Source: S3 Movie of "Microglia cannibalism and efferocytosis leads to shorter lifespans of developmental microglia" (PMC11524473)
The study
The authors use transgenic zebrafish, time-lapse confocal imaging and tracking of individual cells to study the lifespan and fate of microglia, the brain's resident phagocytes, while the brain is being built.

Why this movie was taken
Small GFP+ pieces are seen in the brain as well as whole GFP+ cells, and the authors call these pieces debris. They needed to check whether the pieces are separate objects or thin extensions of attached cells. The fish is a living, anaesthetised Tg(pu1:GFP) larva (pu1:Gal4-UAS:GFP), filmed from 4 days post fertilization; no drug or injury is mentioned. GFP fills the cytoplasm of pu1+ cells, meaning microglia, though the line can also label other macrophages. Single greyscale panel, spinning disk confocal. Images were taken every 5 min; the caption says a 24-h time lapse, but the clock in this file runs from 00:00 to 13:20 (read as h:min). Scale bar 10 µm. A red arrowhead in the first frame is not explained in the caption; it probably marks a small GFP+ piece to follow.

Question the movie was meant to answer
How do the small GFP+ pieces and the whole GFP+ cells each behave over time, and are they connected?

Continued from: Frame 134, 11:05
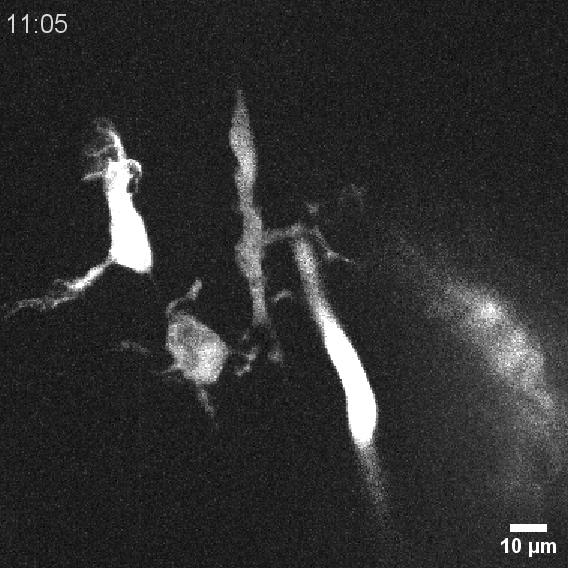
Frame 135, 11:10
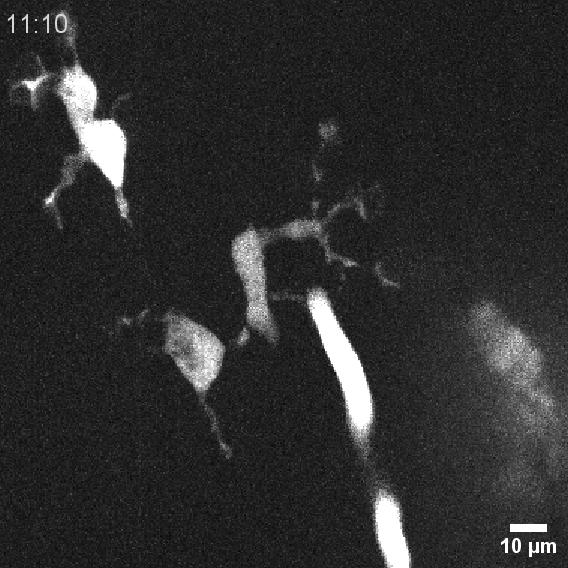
The third GFP+ cell changes direction, abandoning its long upper arm and feeding cytoplasm into its side arm. The upper end withdraws about 37 µm in 5 min, the side arm swells and its tips fork more widely, and the remaining body becomes a short column. Rear-type contraction at one end, with protrusion at the new front, would explain this turn. Separate-looking beads beyond the side arm line up with its fork, so they are probably parts of a new branch.

The brighter microglia keeps migrating: front and rear both advance roughly 25 µm, widening the gap from its former neighbour to about 25 µm. Its body pinches into two lobes with a 10 µm tail, perhaps squeezing through a tight space. The dimmer microglia stays put, its curled arm gone and its lower process slimmer and longer.

The very bright spindle no longer meets the third cell's forked arm, so that was overlap or brief contact. A second bright body lies end to end with it, either another cell or the same one dipping in depth.

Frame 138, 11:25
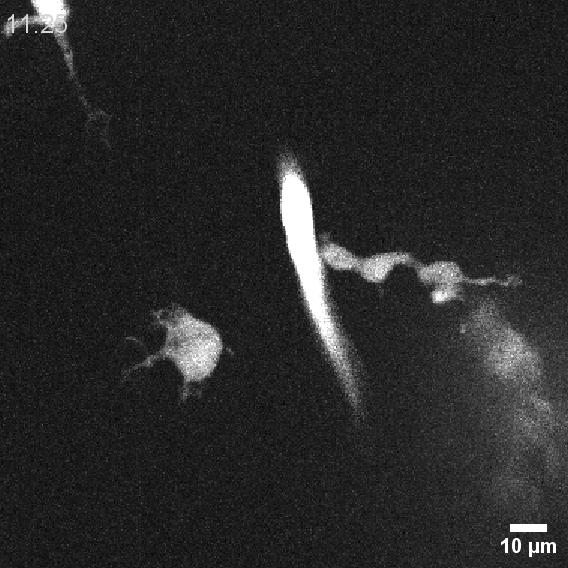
The third GFP+ cell completes its turn by moving its body into the former side arm. By 11:15 the old column has emptied into a curved tail. That tail withdraws by 11:20 while the front keeps extending, carrying the bulk of the cell roughly 40 µm. By 11:25 it is a chain of three swellings joined by narrow necks, as if squeezing between unlabelled cells. A continuous lower branch at 11:15 becomes a row of beads at 11:20 and is then gone: a retracting living process can pass for debris.

The brighter microglia moves about another 45 µm, almost leaving the field. Its trailing process beads, then thins to a forked filament, consistent with rear contraction. The dimmer microglia stays put, swapping its long lower arm for short arms around a rounder soma. A faint 8 µm ring beside it lasts one frame.

The very bright spindle and its partner alternate along one line, perhaps confined to a shared path. The spindle crosses the third cell without visible merging, favouring separate depths.

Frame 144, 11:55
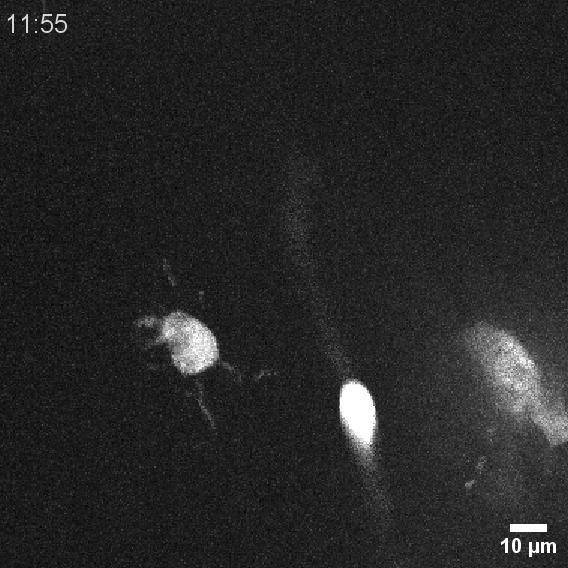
The third GFP+ cell gathers its chain of swellings into one body and migrates out of view, so its turn was a real change of course. The rear swellings feed forward by 11:30, and by 11:35 a rod-like body sends a roughly 20 µm arm with a bulbous tip around the blurred GFP+ profile. Only an oval about 10 µm long remains at 11:40, gone by 11:45: probably its trailing part, although alone it could pass for debris. The broad profile sharpens meanwhile, but whether it joined the third cell is unclear. Scraps below it remain unassigned.

The brighter microglia has left by 11:30. The dimmer one keeps a nearly stationary, compact soma but replaces its thin arms within 5–10 min, so it probably keeps sampling without moving; separate-looking pieces at 11:55 are probably arm segments.

The very bright spindle repeatedly returns to the same line, where a faint trace spans its two positions. One long, fibre-like structure tilting through focus now seems as plausible as migrating cells.

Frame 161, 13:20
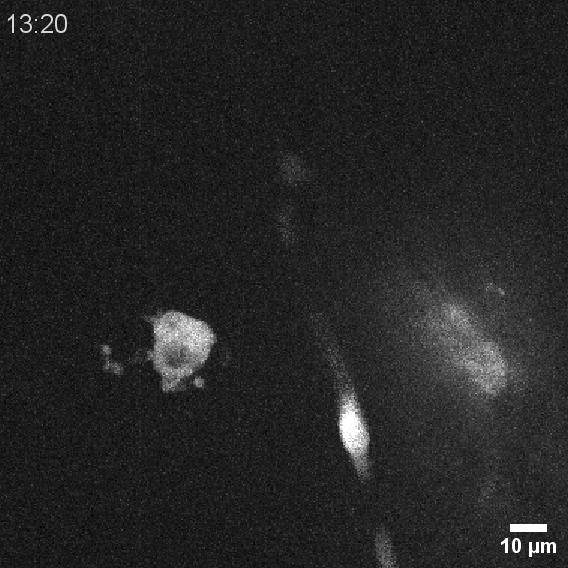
The remaining microglia alternates between one thick arm and several fine ones while its soma hardly travels, probably shuttling cytoplasm as it samples nearby tissue. A fine arm about 45 µm long reaches out at 12:20; the soma shrinks to about 11 µm at 12:25 as a branched arm nearly 30 µm long extends on another side. Similar polarisation returns at 13:00–13:05, with a hollow, looped arm. By 13:20 that arm has withdrawn and the soma measures about 17 µm. Its new GFP-poor pocket could be a phagosome, the nucleus or a fold.

Scraps at 13:20 lie where the arm's loops were, so they are probably retracting remnants, though shedding is possible; the 3 µm bead beside the soma is unresolved. The original puncta remain absent although no bright cell now covers their site. Lasting masking is therefore unlikely, while uptake, removal or loss from the focal plane remain possible.

The very bright structure appears at 12:40 as one continuous length of over 80 µm, spanning its earlier positions. At other times a different short stretch of that line shines, or none does, changing within 5 min while the microglia stays sharp. One fibre-like structure dipping through focus would fit; so would GFP+ cells passing along a narrow channel, perhaps a vessel. The blurred profile's curved neighbour disappears by 13:05, its identity unresolved.

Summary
Microglia patrol the developing brain with processes they extend and withdraw within minutes, probably by actin protrusion and contraction, and engulf what they find. From 00:00 to 03:40, a cluster of 1–2 µm GFP+ puncta drifted only about 9 µm and kept nearly constant brightness while a branched microglia repeatedly remodelled its arms 30 µm or more away. A brighter GFP+ cell then extended a process to the puncta and opened a cup over the lower ones by 03:45; by 04:00 none remained separate, and none returned. A dimmer cell, probably the first microglia, moved its soma about 45 µm between 04:45 and 05:00 and met the brighter one. They stayed in contact until about 11:00, when the brighter cell migrated away with no sign of fusion. A third GFP+ cell entered from 08:20, migrated, reversed, turned and left by 11:45. The dimmer cell remained, still sampling, at 13:20. No microglial death was seen.

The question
The movie answers partly. The marked puncta behaved as a separate object: they kept their pattern, drifted slowly and grew no projections while cells changed shape within 5 min (00:00, 02:50). They disappeared one after another as a cell arriving from elsewhere covered them (03:45–04:00), so they were not its tip, and uptake is likely. No connection was visible, even in the average of the frames from 00:10 to 03:20, but a stalk too thin, dim or deep cannot be excluded. Their site was bare after the bright cell had left, so lasting masking is unlikely, though removal or a change of depth is possible. Their origin was not shown. Many other pieces proved to be, or probably were, parts of living processes (08:20–08:40, 11:00–11:05), so isolation in one frame is not enough; persistence matters. Some scraps at 13:20 remain unassigned.

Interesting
1. One GFP+ cell probably engulfed GFP+ debris (03:45–04:00). If the debris came from a microglia, microglia may clear their own kind's remains; in mice, astrocytes do most of that clearing (PMC9592609). Uptake is fairly likely; the source is unknown. Photoconverting single microglia, with a lysosomal marker and full 3D stacks, would test both.

2. Two microglia with unequal GFP stayed in contact for about 6 h, one holding still while the other finally slid away. This could mean adhesion, shared cargo or simple crowding. Lasting contact is likely, fusion very unlikely, and the function a guess. Two-colour membrane labels would test contact, and laser removal of one partner would test whether the other's motility changes.

3. Cells repeatedly formed hollow cups or rings about 8–12 µm wide that often opened within 5–10 min (10:00, 10:30–10:40, 11:00), although one held its place for about 20 min before opening (09:05–09:30). They may be ruffles, fluid uptake or rejected phagocytic targets; in other larval zebrafish, about 40% of microglial phagocytic cups are aborted (PMC9674339). The transience is clear, the purpose uncertain. Neuronal and apoptotic labels, a PI3P reporter and fluorescent dextran would separate these.

